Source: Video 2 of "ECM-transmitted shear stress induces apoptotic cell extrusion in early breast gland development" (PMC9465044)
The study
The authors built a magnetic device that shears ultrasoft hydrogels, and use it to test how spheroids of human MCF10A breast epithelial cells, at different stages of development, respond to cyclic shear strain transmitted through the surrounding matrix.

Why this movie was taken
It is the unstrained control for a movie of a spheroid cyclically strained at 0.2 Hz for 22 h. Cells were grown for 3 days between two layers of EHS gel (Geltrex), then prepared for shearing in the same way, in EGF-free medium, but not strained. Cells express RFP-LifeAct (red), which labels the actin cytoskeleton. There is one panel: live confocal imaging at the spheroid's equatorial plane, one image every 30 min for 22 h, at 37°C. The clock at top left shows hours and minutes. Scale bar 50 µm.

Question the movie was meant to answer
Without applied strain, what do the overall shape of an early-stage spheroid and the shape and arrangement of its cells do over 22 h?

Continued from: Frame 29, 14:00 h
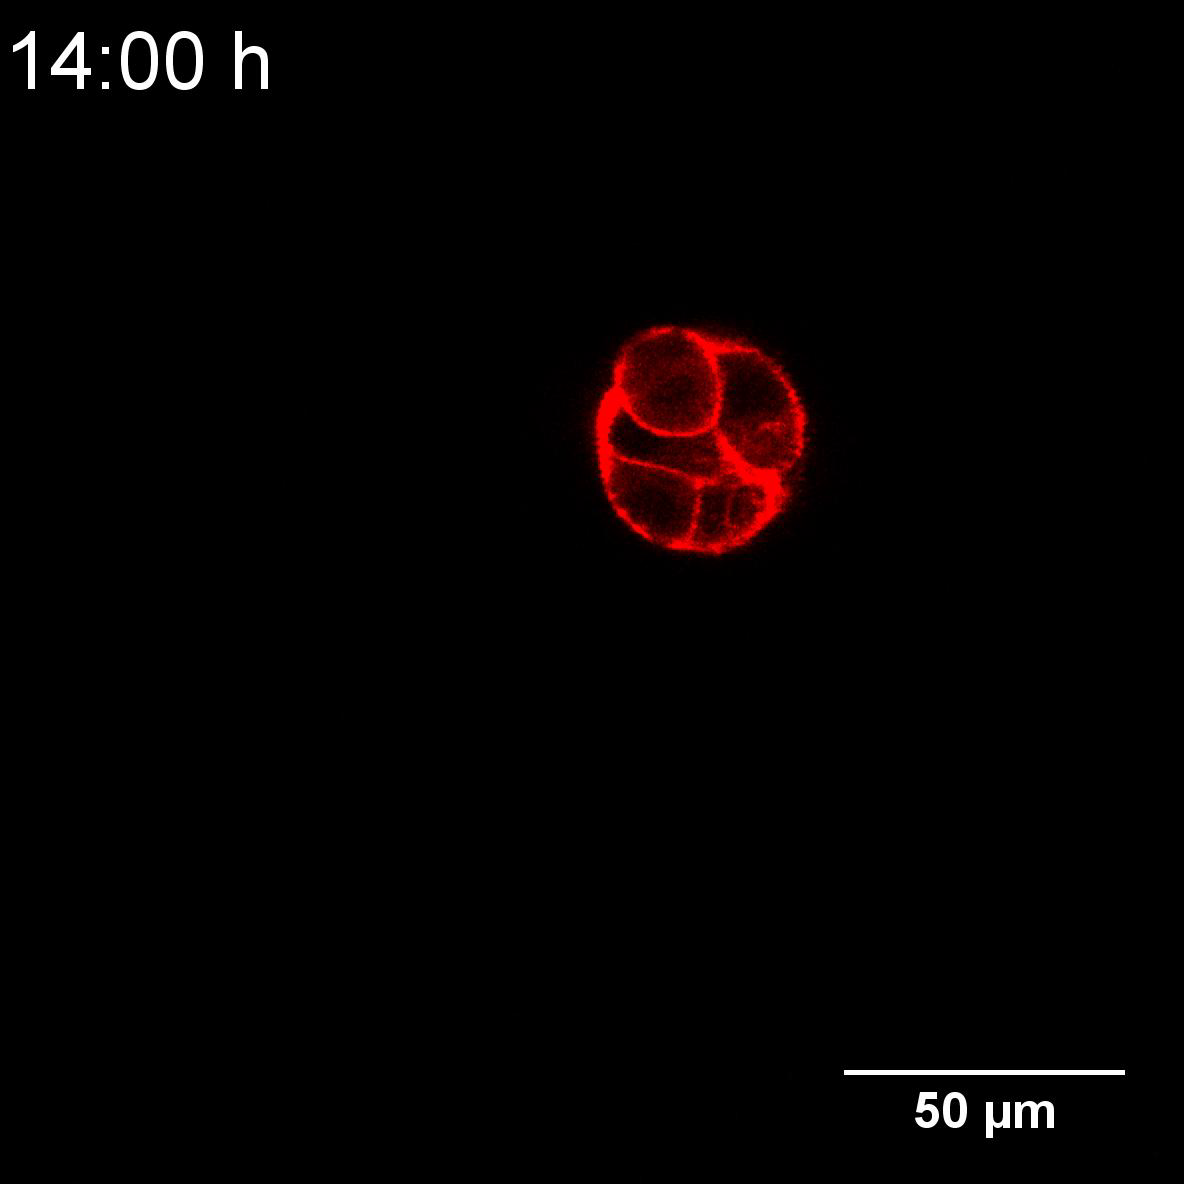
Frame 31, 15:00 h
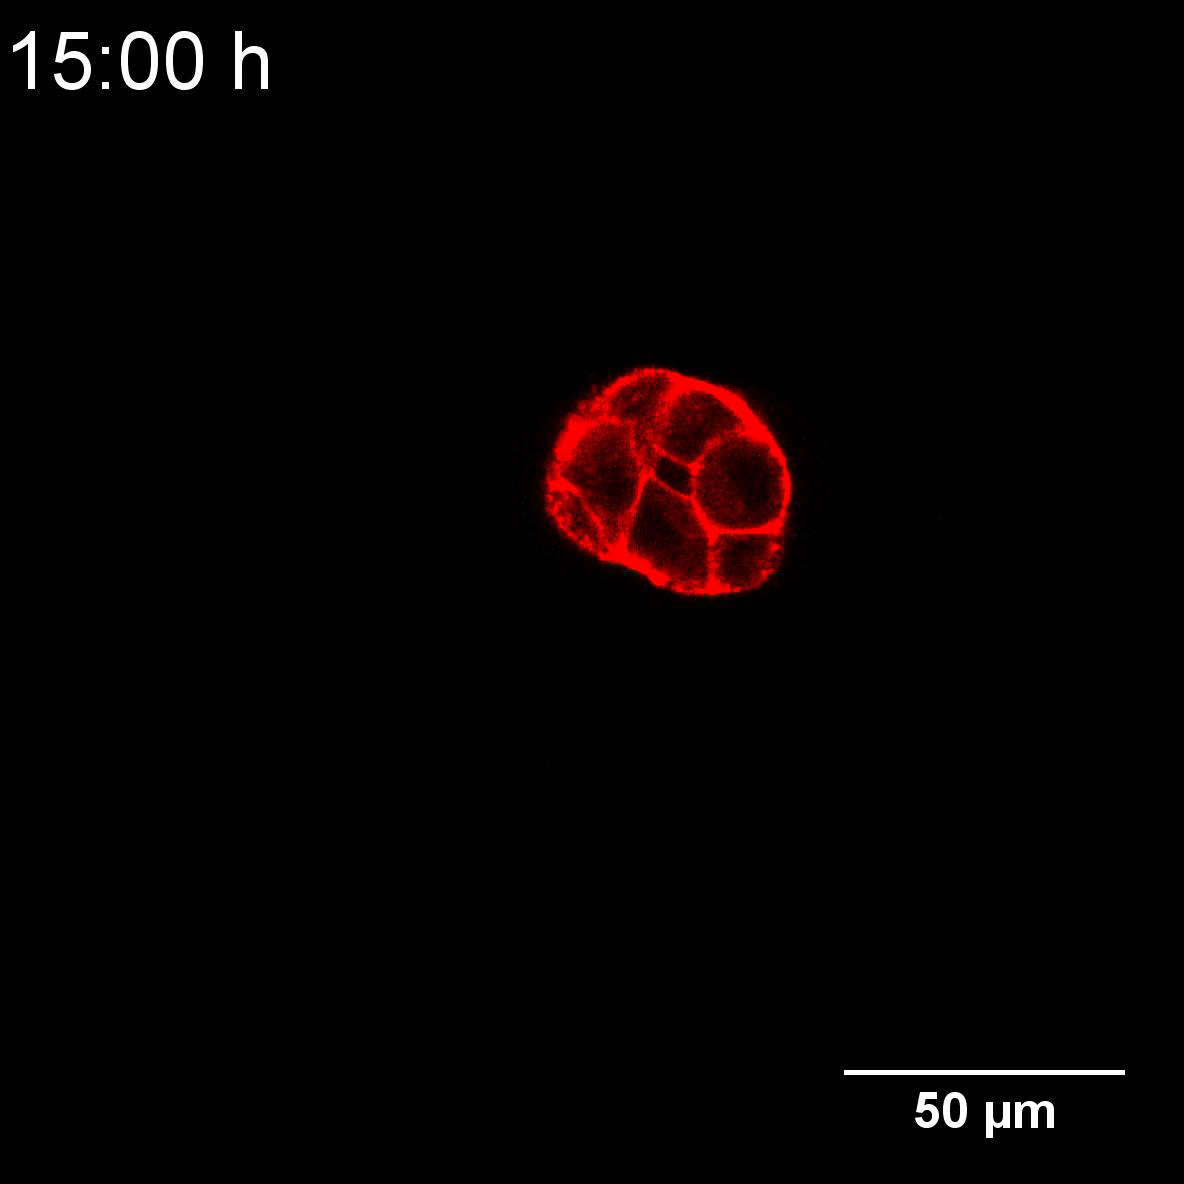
The spheroid reappears cohesive after one time point, 14:30, that shows no signal at all, and a very different set of cells now lies in the plane. Imaging was interrupted or focus was lost there, so the cluster may have been cut at a new level on return; substantial rolling on its tilted axis could produce the same change. Six or so profiles become about eight, several of them smaller, and the middle cell that lay beneath the near-sphere is no longer recognizable. Division could add cells: two modest profiles at the top might be daughters of the near-sphere. But cell identities cannot be followed across the gap, and no furrow is caught.

A smooth, round cell about 17 µm across now sits on the right, indenting its neighbours. It may be the near-sphere carried clockwise, but that needs over 100° in an hour, so the former right-hand cell rounding up, or another cell coming into the section, is as plausible.

A small polygonal space, about 6 by 4 µm, appears at the centre where contacts converge. It could be a cell's tip or a nascent lumen; its thin actin border shows no clear apical enrichment. The outline lengthens to about 47 by 39 µm, with more than a tenth more area than at 14:00. It has a flattened lower-left side, but F-actin is as thick on the rounded upper right, so thickness alone does not explain the flattening. Nothing invades.

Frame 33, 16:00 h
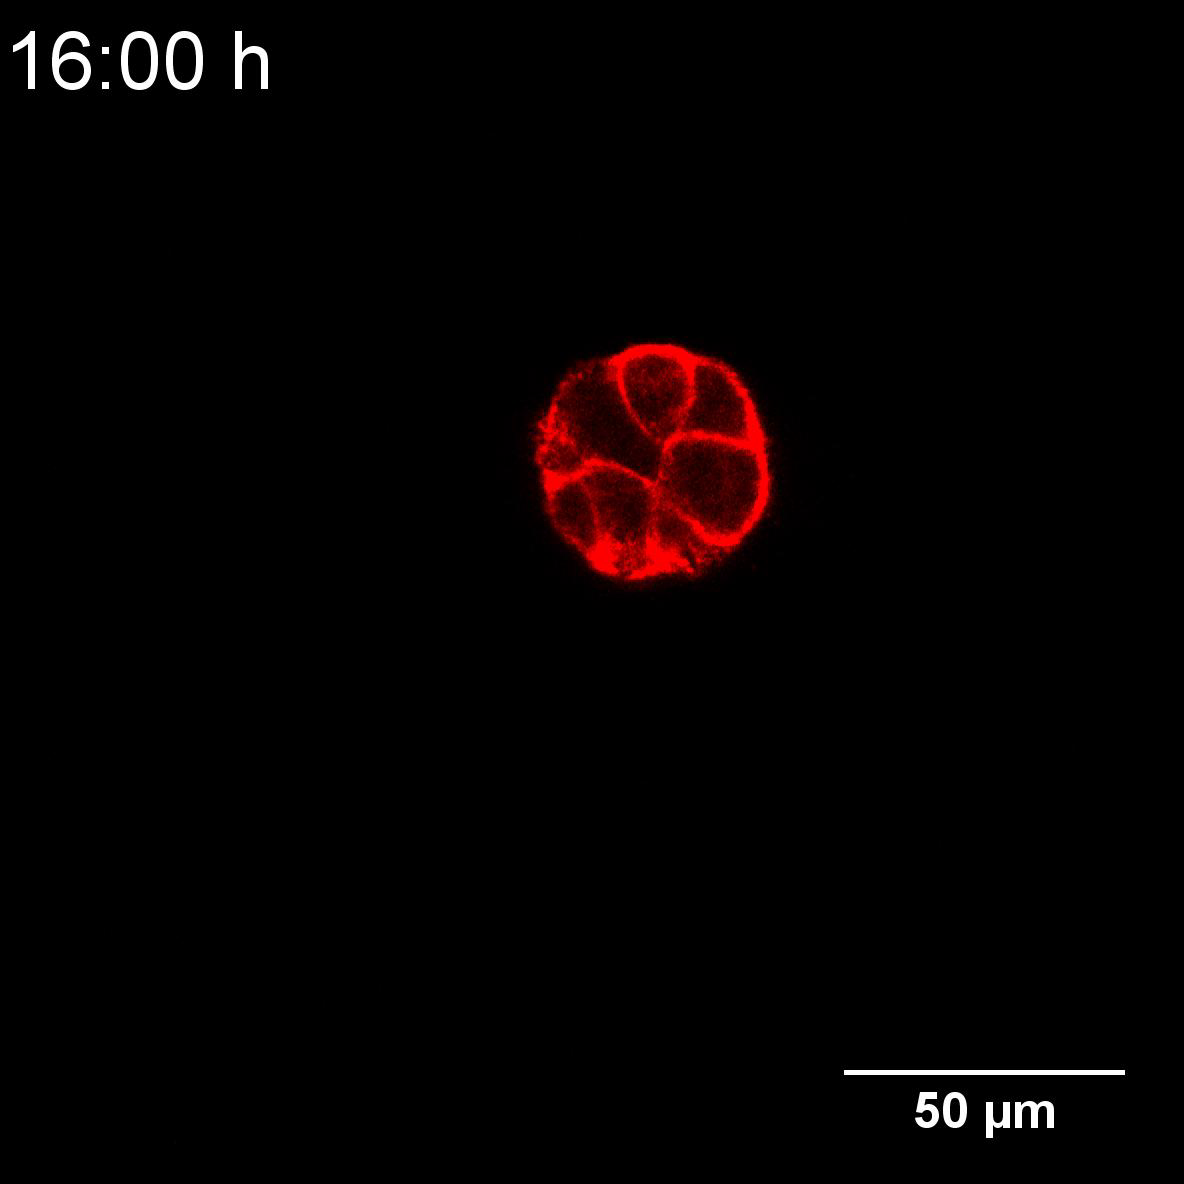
The spheroid keeps rolling, probably now about an axis that runs through the right-hand cell. That cell stays in place, drifting perhaps 20° clockwise, while the profiles around it are replaced. At 15:30 the cells form a rosette, tapering inward to a small round profile about 6–8 µm across. By 16:00 that profile is gone, and a large, dim cell at the upper left tapers to the same central point. The central space I described at 15:00 was therefore probably this cell's inner tip cut in cross-section, making a nascent lumen less likely. Real junction shortening could also close the rosette.

The right-hand cell is no longer a sphere but a broad, flatter-sided profile about 19 µm across. An hour of roundness without a furrow gives no support to division.

The outline recovers too: the flattened lower-left side rounds out, a notch at the upper right appears and smooths, and the cluster is about 42 µm across. Speckled actin at the base is probably grazed cortex; nothing invades.

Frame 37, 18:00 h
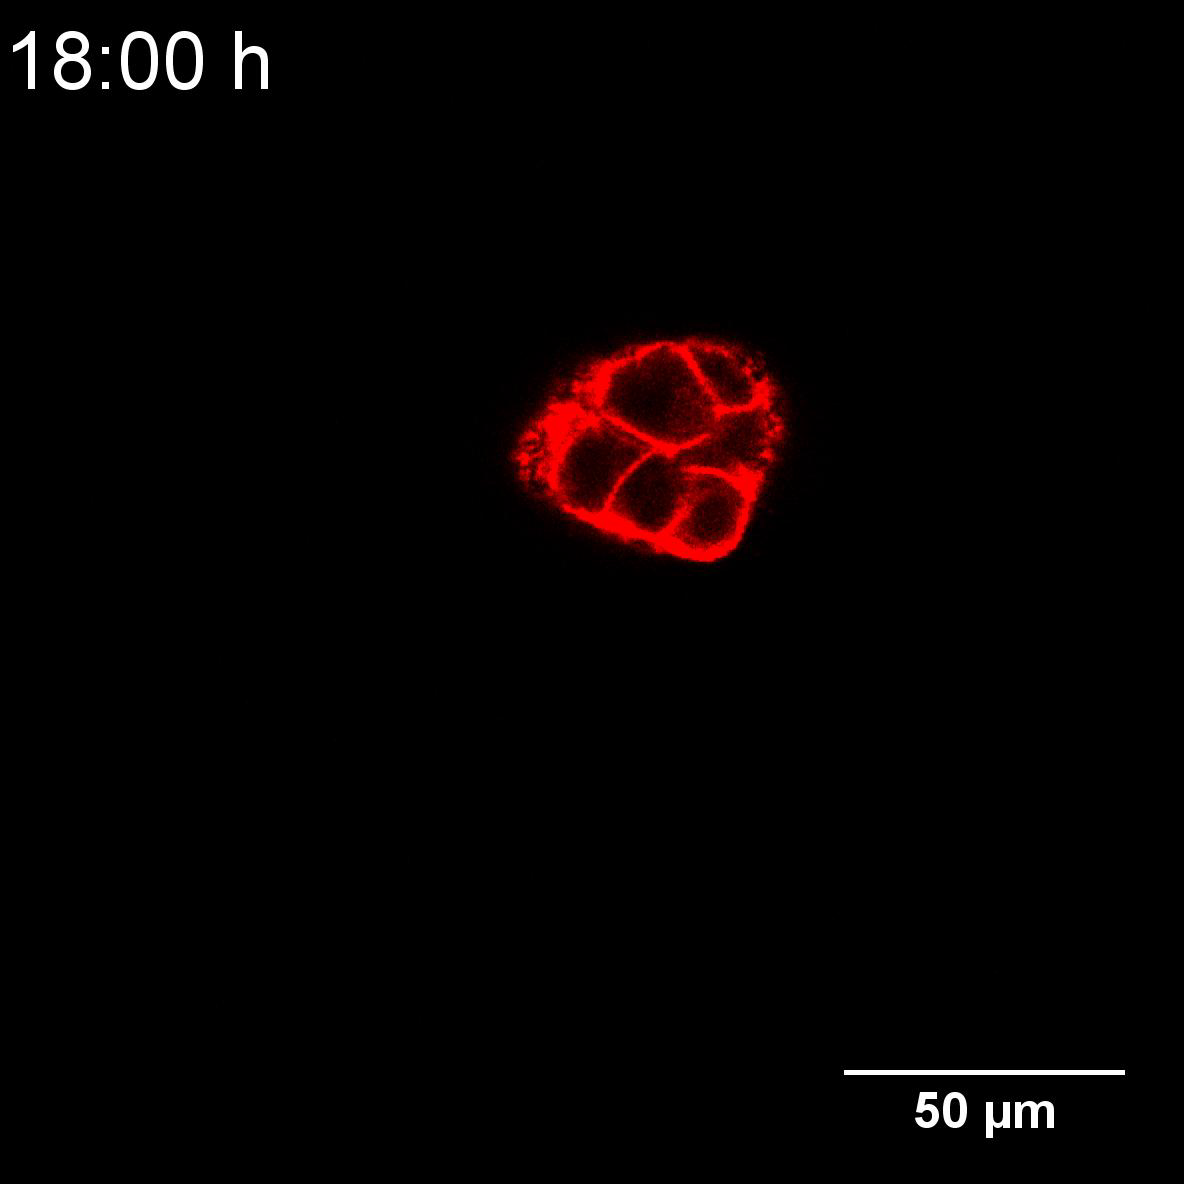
The spheroid resumes cohesive counterclockwise turning, now with its outline strained out of round. The large right-hand cell travels to the top by about 20–30° per half hour, and the pair at the base follows from 17:00, so the pivot through that cell at 16:00 was only temporary. Other profiles still change, so some tilted rolling continues. The large cell rounds again by 17:30, then becomes flatter-sided without halving, which gives no sign of division.

The outline changes from a circle about 43 µm across to a pear-like shape of about 48 by 40 µm, mostly between 16:30 and 17:30. Thick F-actin lines a straightened lower-left side and a blunt corner at the lower right, suggesting uneven cortical tension. The upper-left cell moves to the left end and becomes a speckled, actin-rich bulge. It may be spreading short protrusions onto the gel, or be cut through its basal surface. It stays attached, so this is shape fluctuation rather than established invasion.

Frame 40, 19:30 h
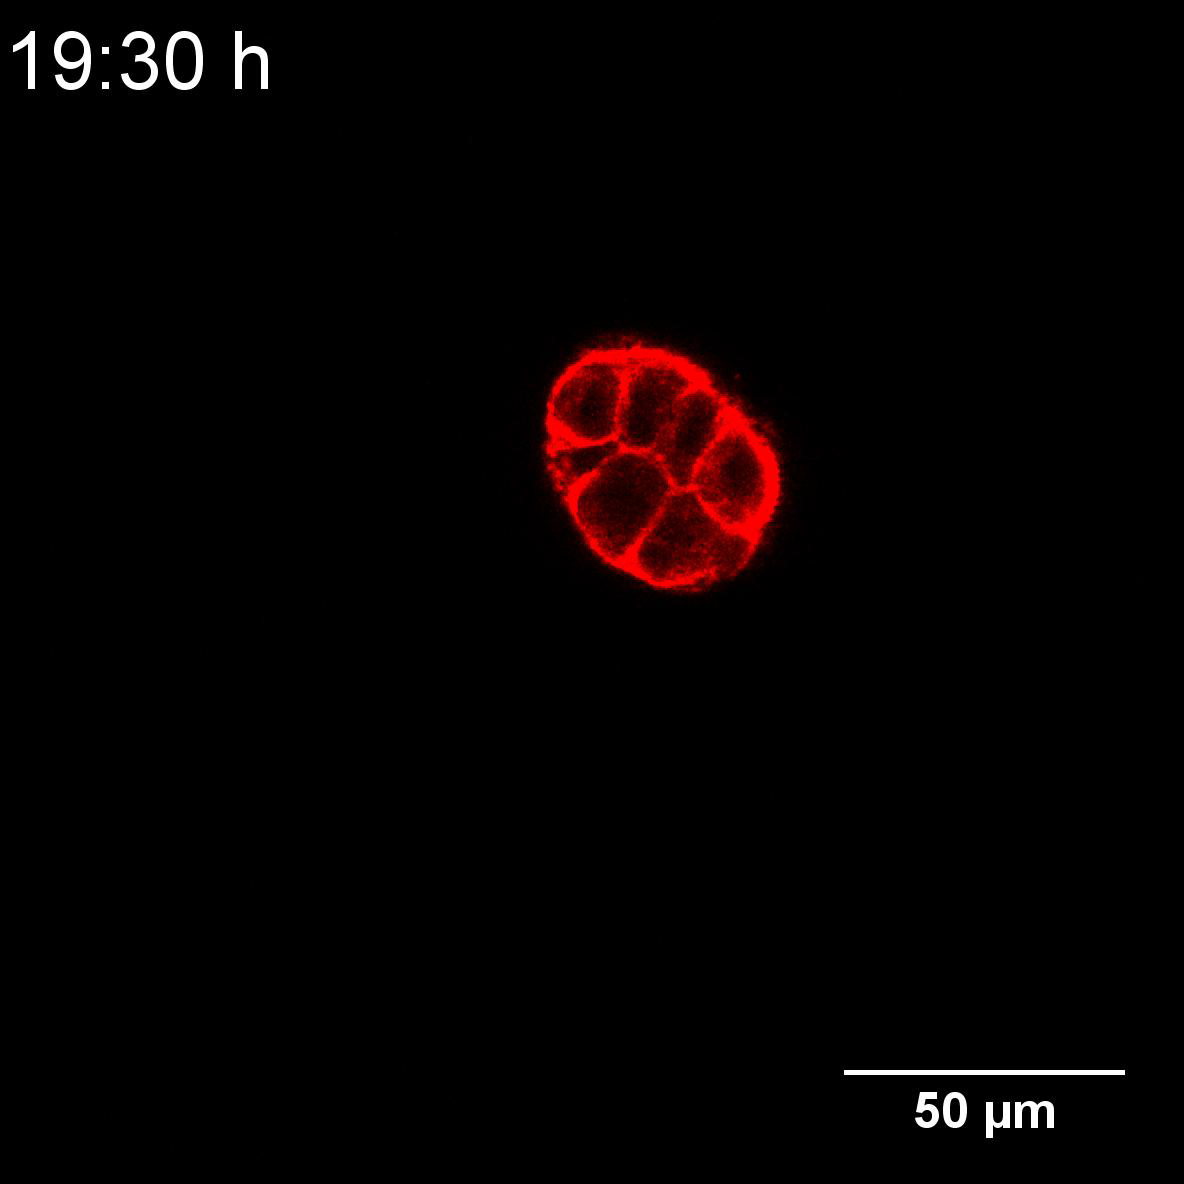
The large cell tracked since 15:00 may now have divided, and this is the strongest candidate so far. At 19:00 it is a smooth, rounded profile about 18–21 µm across at the upper left. By 19:30 two cells of about 12 and 10 by 15 µm sit there, meeting at a straight actin-lined contact; together they cover slightly more of the section than the large cell did, as two halves of one cell should. The neighbours can still be matched: the right-hand cell turns about 15° counterclockwise, while the lower-left and bottom cells hardly move, so wholesale rolling is a weaker explanation than before. Still, no furrow or chromosomes are seen, and the small upper-right cell present at 18:30 could have rolled back into view beside a smaller section of the large one. If division did occur, a cell already committed to the cycle could have completed it without EGF.

The left-hand bulge is drawn in by 18:30–19:00, supporting reversible shape fluctuation. The outline becomes rounder, then a smooth oval of about 49 by 38 µm, perhaps lengthened by repacking. No lumen or invasion appears.

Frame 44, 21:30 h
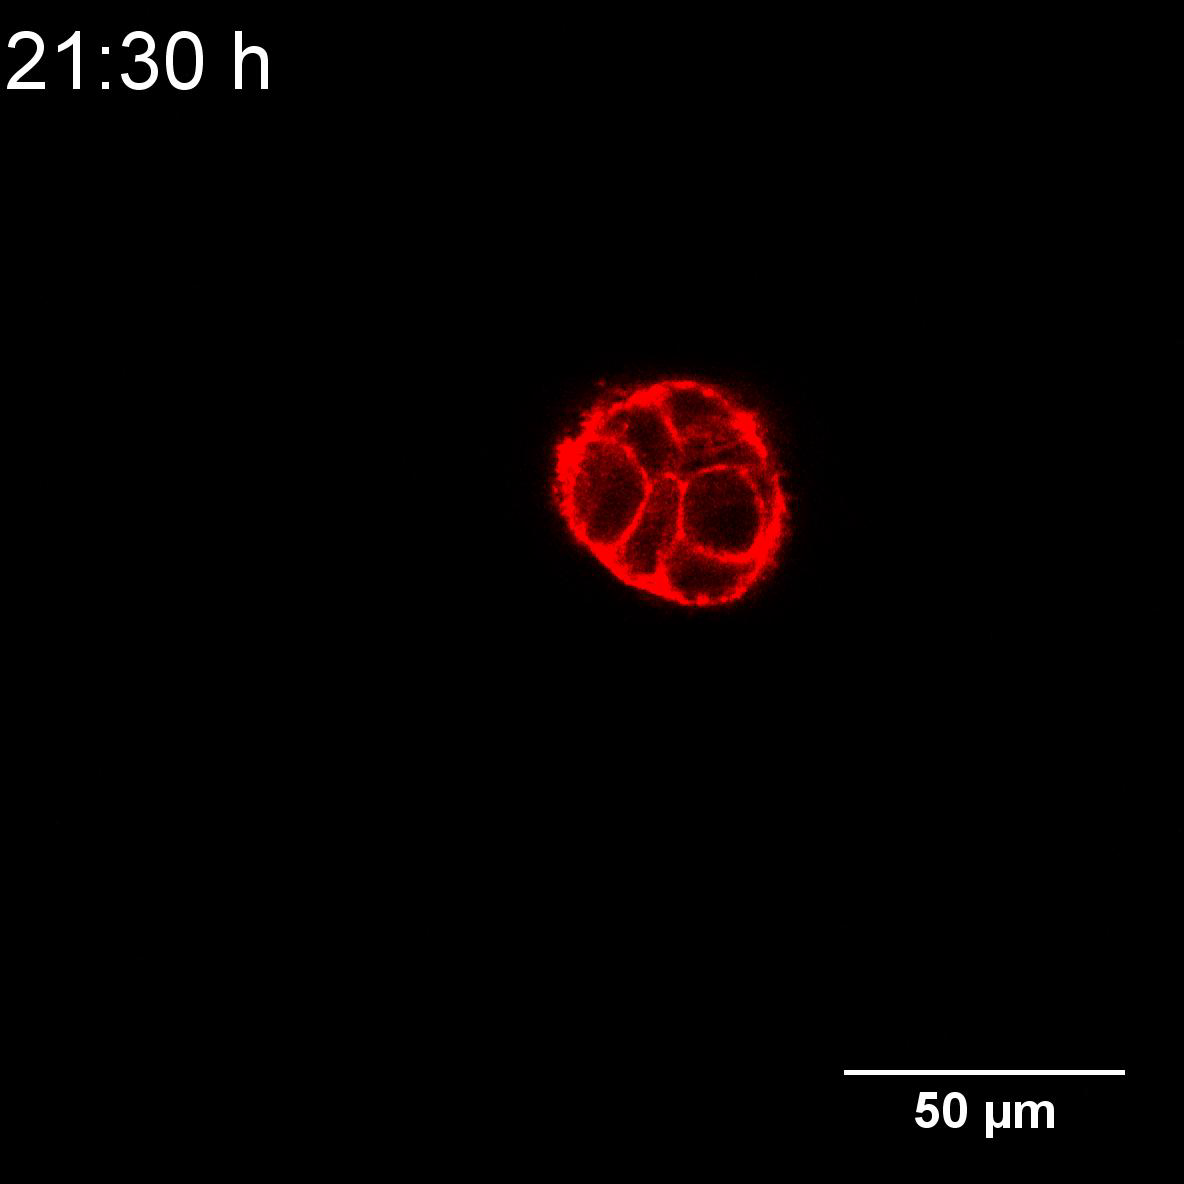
The spheroid continues its cohesive counterclockwise turn, lengthens a little further, then relaxes toward a rounder form without any imposed strain. From 20:30 the upper-right cell moves to the top and the round lower-right cell climbs to the right, but by unequal angles (roughly 50° against 20°), so tilted rolling or some neighbour sliding must accompany the turn. The speckled zones that replace the upper cells at 20:30 fit cortex grazed as those cells roll out of the plane.

The pair I proposed as daughters stays separated by a thick actin contact at 20:00, then one is reduced to speckles at the left edge. They are probably distinct cells, but division remains unproven.

The right-hand cell keeps a smooth, round profile about 15 µm across for an hour, without a furrow. A thin, actin-rich strip separates it from the gel, perhaps an overlapping neighbour.

The oval is most drawn out at 20:00–20:30, about 50 by 36–38 µm, as the section changes. It then shortens steadily to about 45 by 39 µm by 21:30, consistent with cortical tension and adhesion pulling the cluster compact. No lumen or invasion appears.

